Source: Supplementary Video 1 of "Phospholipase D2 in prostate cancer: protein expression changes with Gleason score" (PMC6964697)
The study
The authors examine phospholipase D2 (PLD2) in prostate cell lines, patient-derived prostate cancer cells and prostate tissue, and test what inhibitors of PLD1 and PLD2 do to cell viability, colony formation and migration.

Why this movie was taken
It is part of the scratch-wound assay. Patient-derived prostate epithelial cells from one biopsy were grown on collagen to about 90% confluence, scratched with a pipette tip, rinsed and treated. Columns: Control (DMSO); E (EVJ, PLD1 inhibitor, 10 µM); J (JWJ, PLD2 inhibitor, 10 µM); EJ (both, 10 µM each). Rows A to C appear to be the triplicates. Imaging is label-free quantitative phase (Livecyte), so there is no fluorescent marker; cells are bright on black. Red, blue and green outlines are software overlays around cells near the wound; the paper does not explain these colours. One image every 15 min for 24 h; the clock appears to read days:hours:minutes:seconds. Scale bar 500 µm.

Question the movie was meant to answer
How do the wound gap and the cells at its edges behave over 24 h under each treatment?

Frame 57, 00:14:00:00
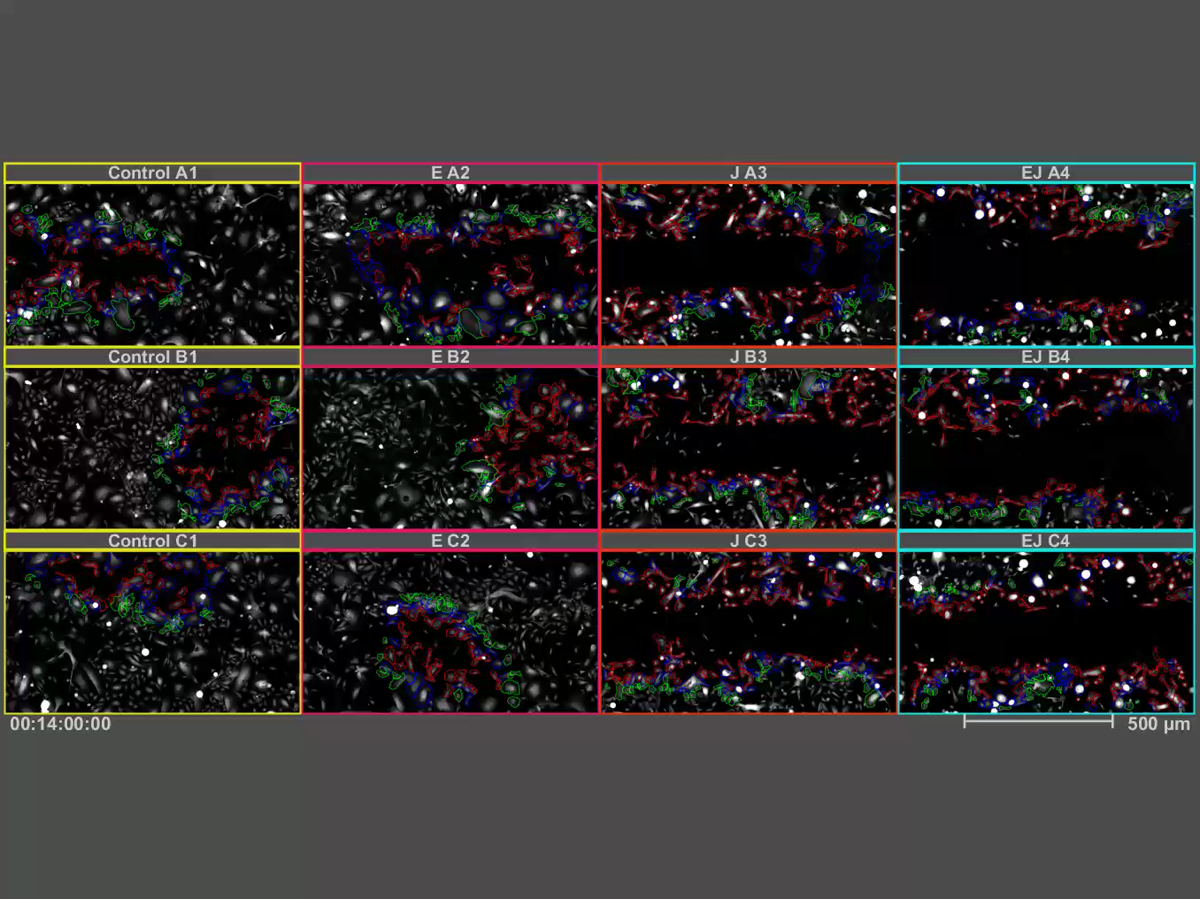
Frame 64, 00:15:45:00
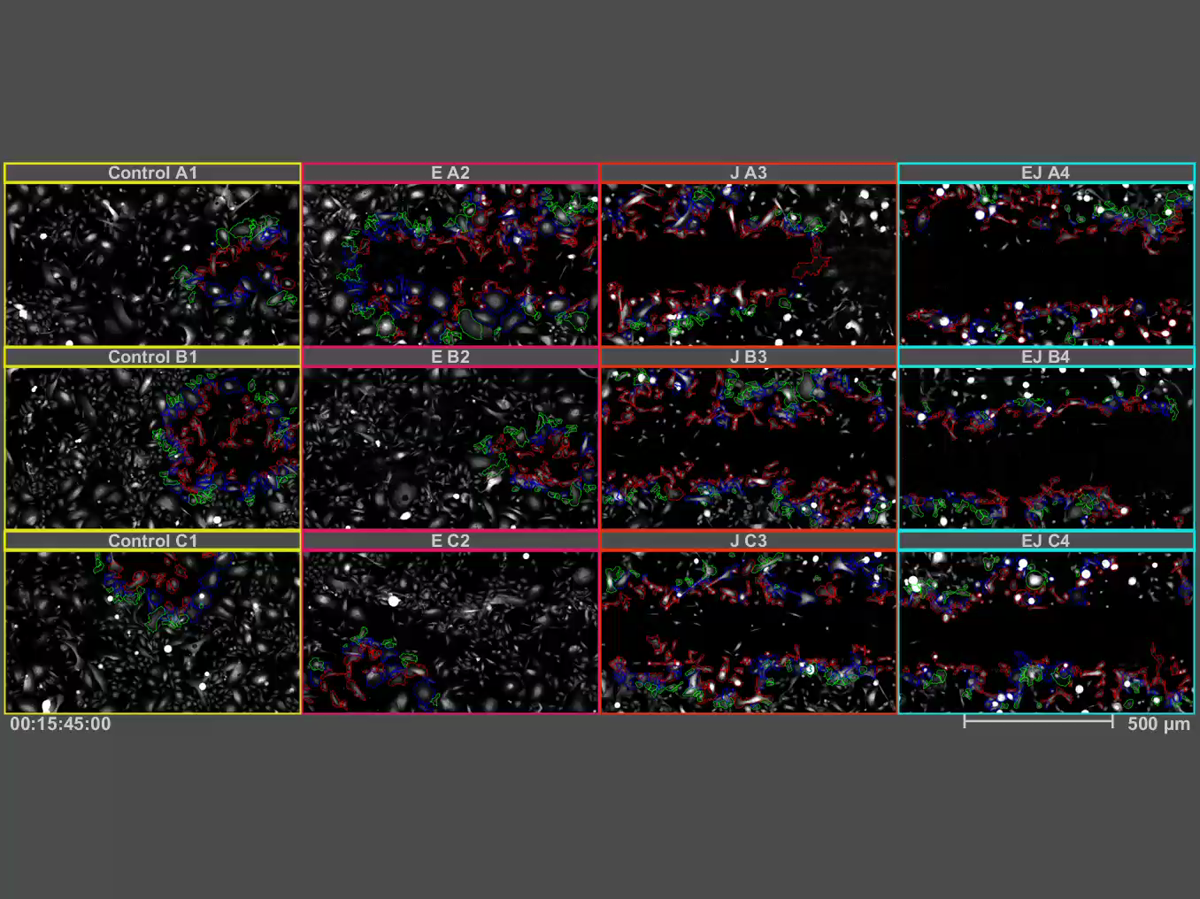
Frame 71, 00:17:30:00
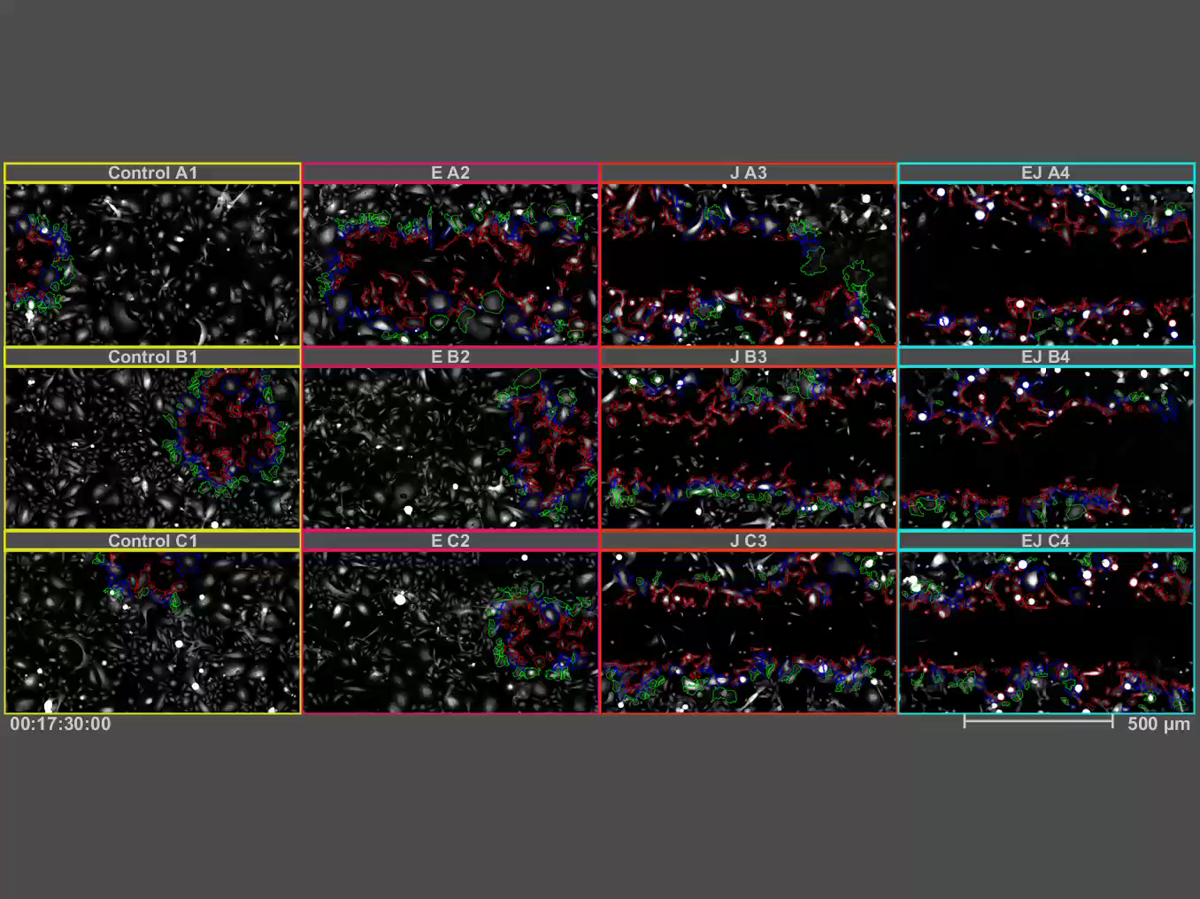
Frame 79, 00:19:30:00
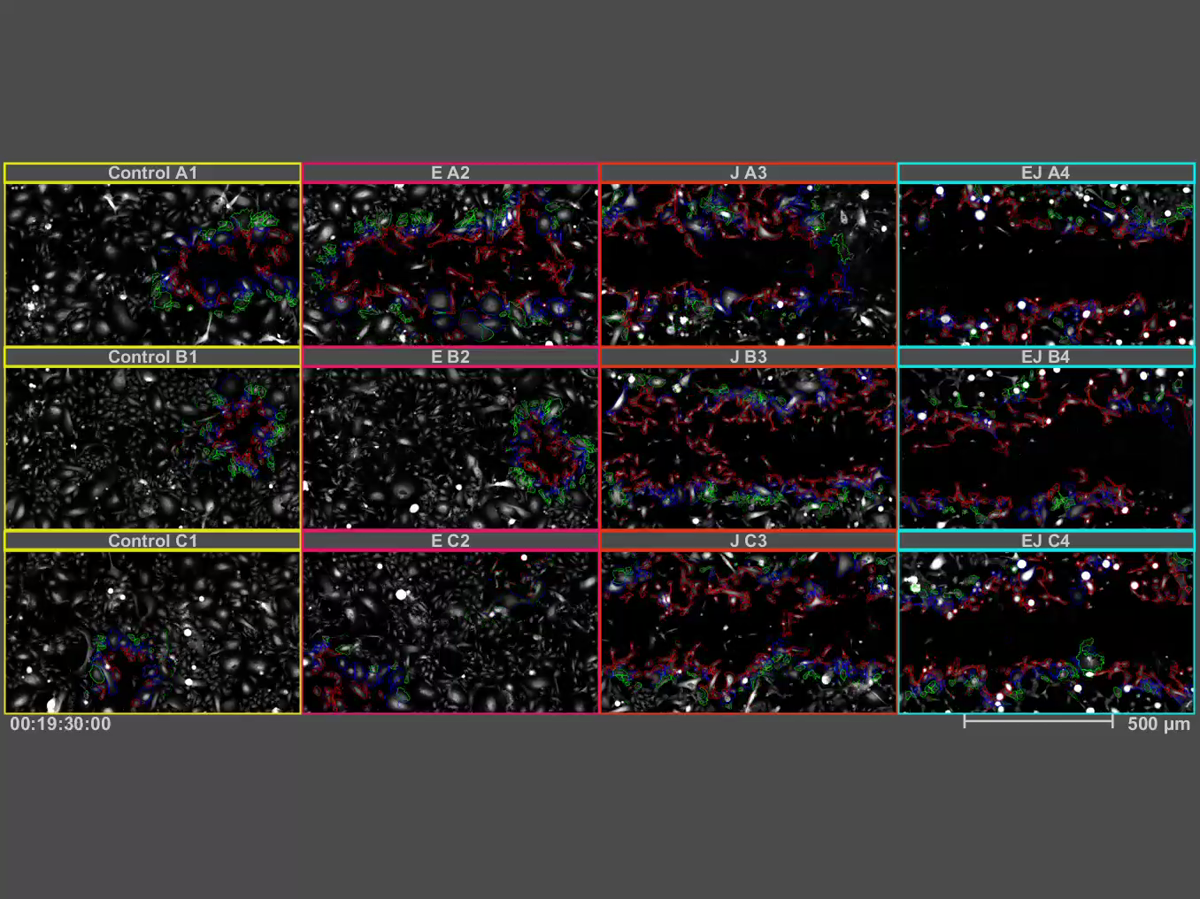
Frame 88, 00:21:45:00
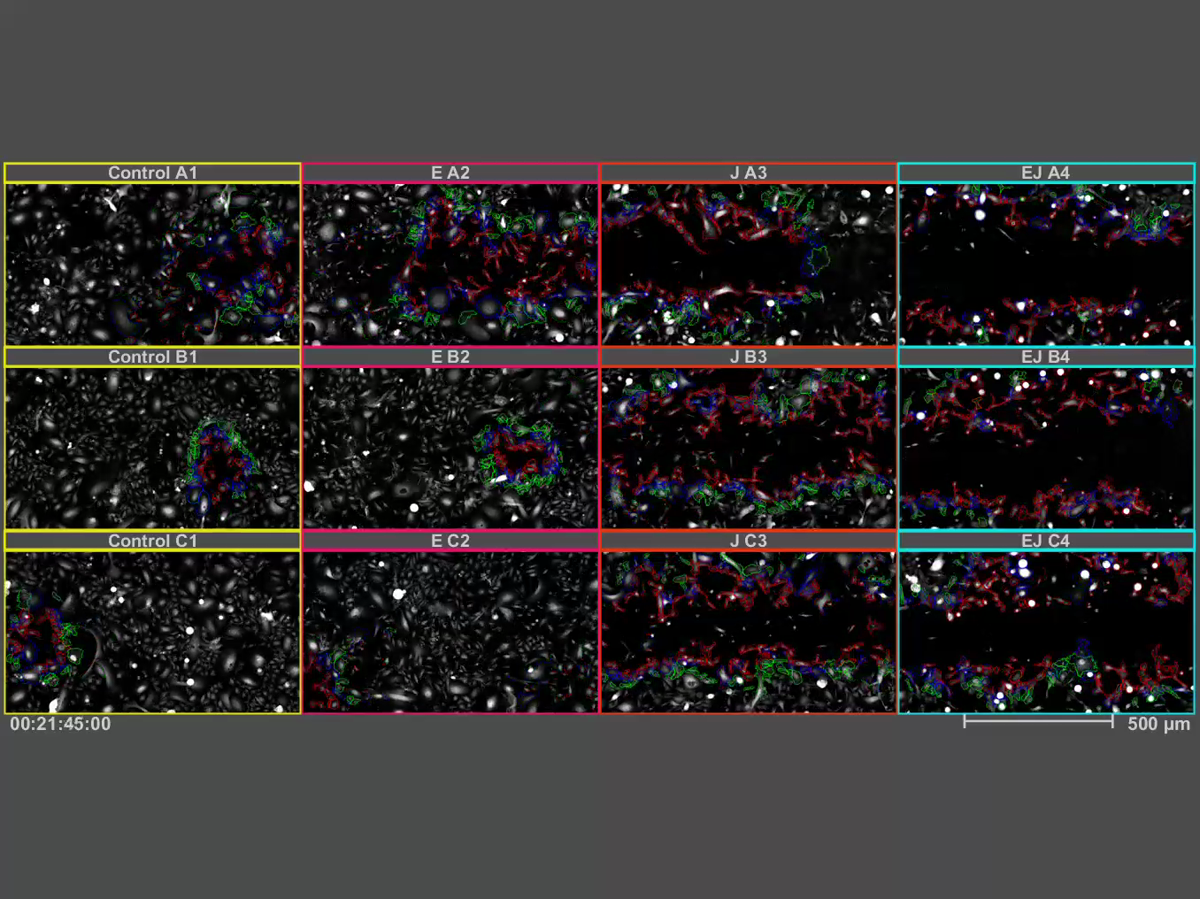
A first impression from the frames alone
The last open pockets tend to be bordered by, or contain, large flat cells that hardly move. In E A2 a row of large, flat cells holds the lower margin of the gap that never fills. Large cells also line Control A1's slot and sit at the rim of Control B1's pocket, and E B2's final outlined pocket is drawn around such cells while small cells crowd the rest of the well. The simple reading is that large cells are poor migrants, so a border rich in them supplies few colonisers. A less obvious possibility is that they obstruct or repel small cells, or alter the nearby matrix, and so set local closure regardless of drug. The outline complicates this, because one large cell lowers local cell count and can be marked as a gap. The association is seen; the mechanism is inference.

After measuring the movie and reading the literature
Large cells crawl slowly; closure link not found
In this scratch-wound movie 59 of 64 tracked large flat cells move more slowly than the typical small cell, but stretches of wound edge rich in them at the start did not fill later, and two of the four named last 'open pockets' are mostly outlines drawn outside the original wound.

What cannot be settled comes first. Whether large cells cause gaps to stay open would need stains, removal or more biopsies. The correlational test that the idea needs came out null.

What is seen: the culture mixes many small cells with a minority of large flat ones. In six control and EVJ wells, 59 of 64 large tracks were slower than the typical small cell of their well, usually about 7 against 17-20 um per hour, less extreme in E C2 (10 against 20). The first reader was right on this. Nothing here says whether they are senescent or differentiated.

The first reader was also partly right about the last outlines. At frame 97 they hold about twice the large-cell area of the rest of the well in Control B1, E B2 and Control A1, but half as much in E A2. This is one frame, unblinded, in wells chosen for the impression; E B2 alone would not pass a placement test, and earlier outlines showed no enrichment. In B1 and E B2 the final inner outline lies 80% and 94% outside the original wound, and in E B2 it jumps across the well while the cells stay still. Those two are sparse patches in or beside the old cell sheet, not unhealed gap. A1 and E A2 do keep real gaps.

Do large cells at the starting edge predict slow filling? Over 12 margins, no: correlations ran from -0.13 to +0.20, and restricting to the very edge or the largest cells changed nothing. An injected effect averaging -0.26 would have been caught in 46 of 60 trials, so only a weak effect could hide. Small-cell cover predicted early filling but not fill time. Some evidence goes the other way: the richer half filled less in A1 and E A2, for 79 and 62 of 93 frames, though it filled more in C1 and E C2, for 79 and 89. That is two wells each way.

Small cells advance a little less towards large cells than towards small ones, but body-size exclusion would do this and the events share few large cells.

The nearest known result is that stem-like keratinocyte colonies are the more mobile (PMC6904747); mixed sizes are known in prostate clones (PMC3935944). The source paper's Fig. 4 pools by drug and does not show size. Residual outlines may contribute to its plateau near 0.1, which is inference. Overall: slow large cells are real; a general hold on closure is not found; local effects remain possible.

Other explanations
1) Large cells are poor migrants, so a border rich in them supplies few colonisers. For: low speed (59 of 64 tracks); A1 and E A2 richer halves fill less in 79 and 62 of 93 frames; A1's final outline is enriched. Against: no pooled relation over 12 margins although a moderate effect would have been detected; C1 and E C2 go the other way. As a general rule in these six wells about 15%; locally in A1 or E A2 it remains open.
2) Large cells repel or obstruct small ones. For: 30-min advance towards a large cell 2.9 +/- 0.3 um (639 events) v 4.3 +/- 0.1 towards a small cell (8,710) and 6.0 +/- 0.15 towards an empty target (4,069); reversals 28.6%, 26.0%, 22.1%; near/far small-cell density 0.93 v 1.13. Against: repeated events around few large cells, so the errors are too small; unequal target sizes; advance is still positive, as plain body-size exclusion gives. Passing versus stopping of individual cells was not scored. As a control on closure about 5%.
3) Altered matrix: no marker, untested, about 2%.
4) Gap geometry and entry of cells from the side: filling in B1 and E B2 sweeps from the left (by eye). Not separated from the other causes; can coexist with the best explanation.

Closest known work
Nearest: PMC6904747 (opened): keratinocyte stem cell colonies have a higher locomotive capacity. Same: the proliferative type is the mobile one. Differs: skin, colony speed by optical flow, no size-by-filling test in the passages read.
PMC3935944 (opened): in the DU145 prostate line, holoclones are small packed cells, paraclones enlarged loose ones, meroclones mixed with much larger cells at the edge. Same: size mixture. Differs: no motility in the passages read.
PMC4708897 (opened; N. J. Maitland senior author): irradiated primary prostate cells flatten and look differentiated or senescent. Same: cell type and look. Differs: irradiated, no migration in the passages read.
PMC7723264 (opened): keratinocytes in mouse scratch wounds pass immobile hair follicles. Same: obstacles need not stop closure. Differs: in vivo, follicles.
Left as new: only the size-by-speed counts in this culture and the null for local filling. Checks returned no paper linking local large-cell fraction to local closure; that search was limited.

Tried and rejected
Automatic large-cell segmentation at frame 1: coloured outlines fuse marginal cells; replaced by hand annotation. Scripts that returned nothing were re-run lighter (14, 19). Outline position measured with the panel border included was redone with a 6 px border excluded. My first draft said that open borders were not enriched in large cells and that E A2's two halves fill about equally; checks contradict both as stated, and they are corrected here. J and EJ wells not annotated because they fill little. E C2 is absent from checks.

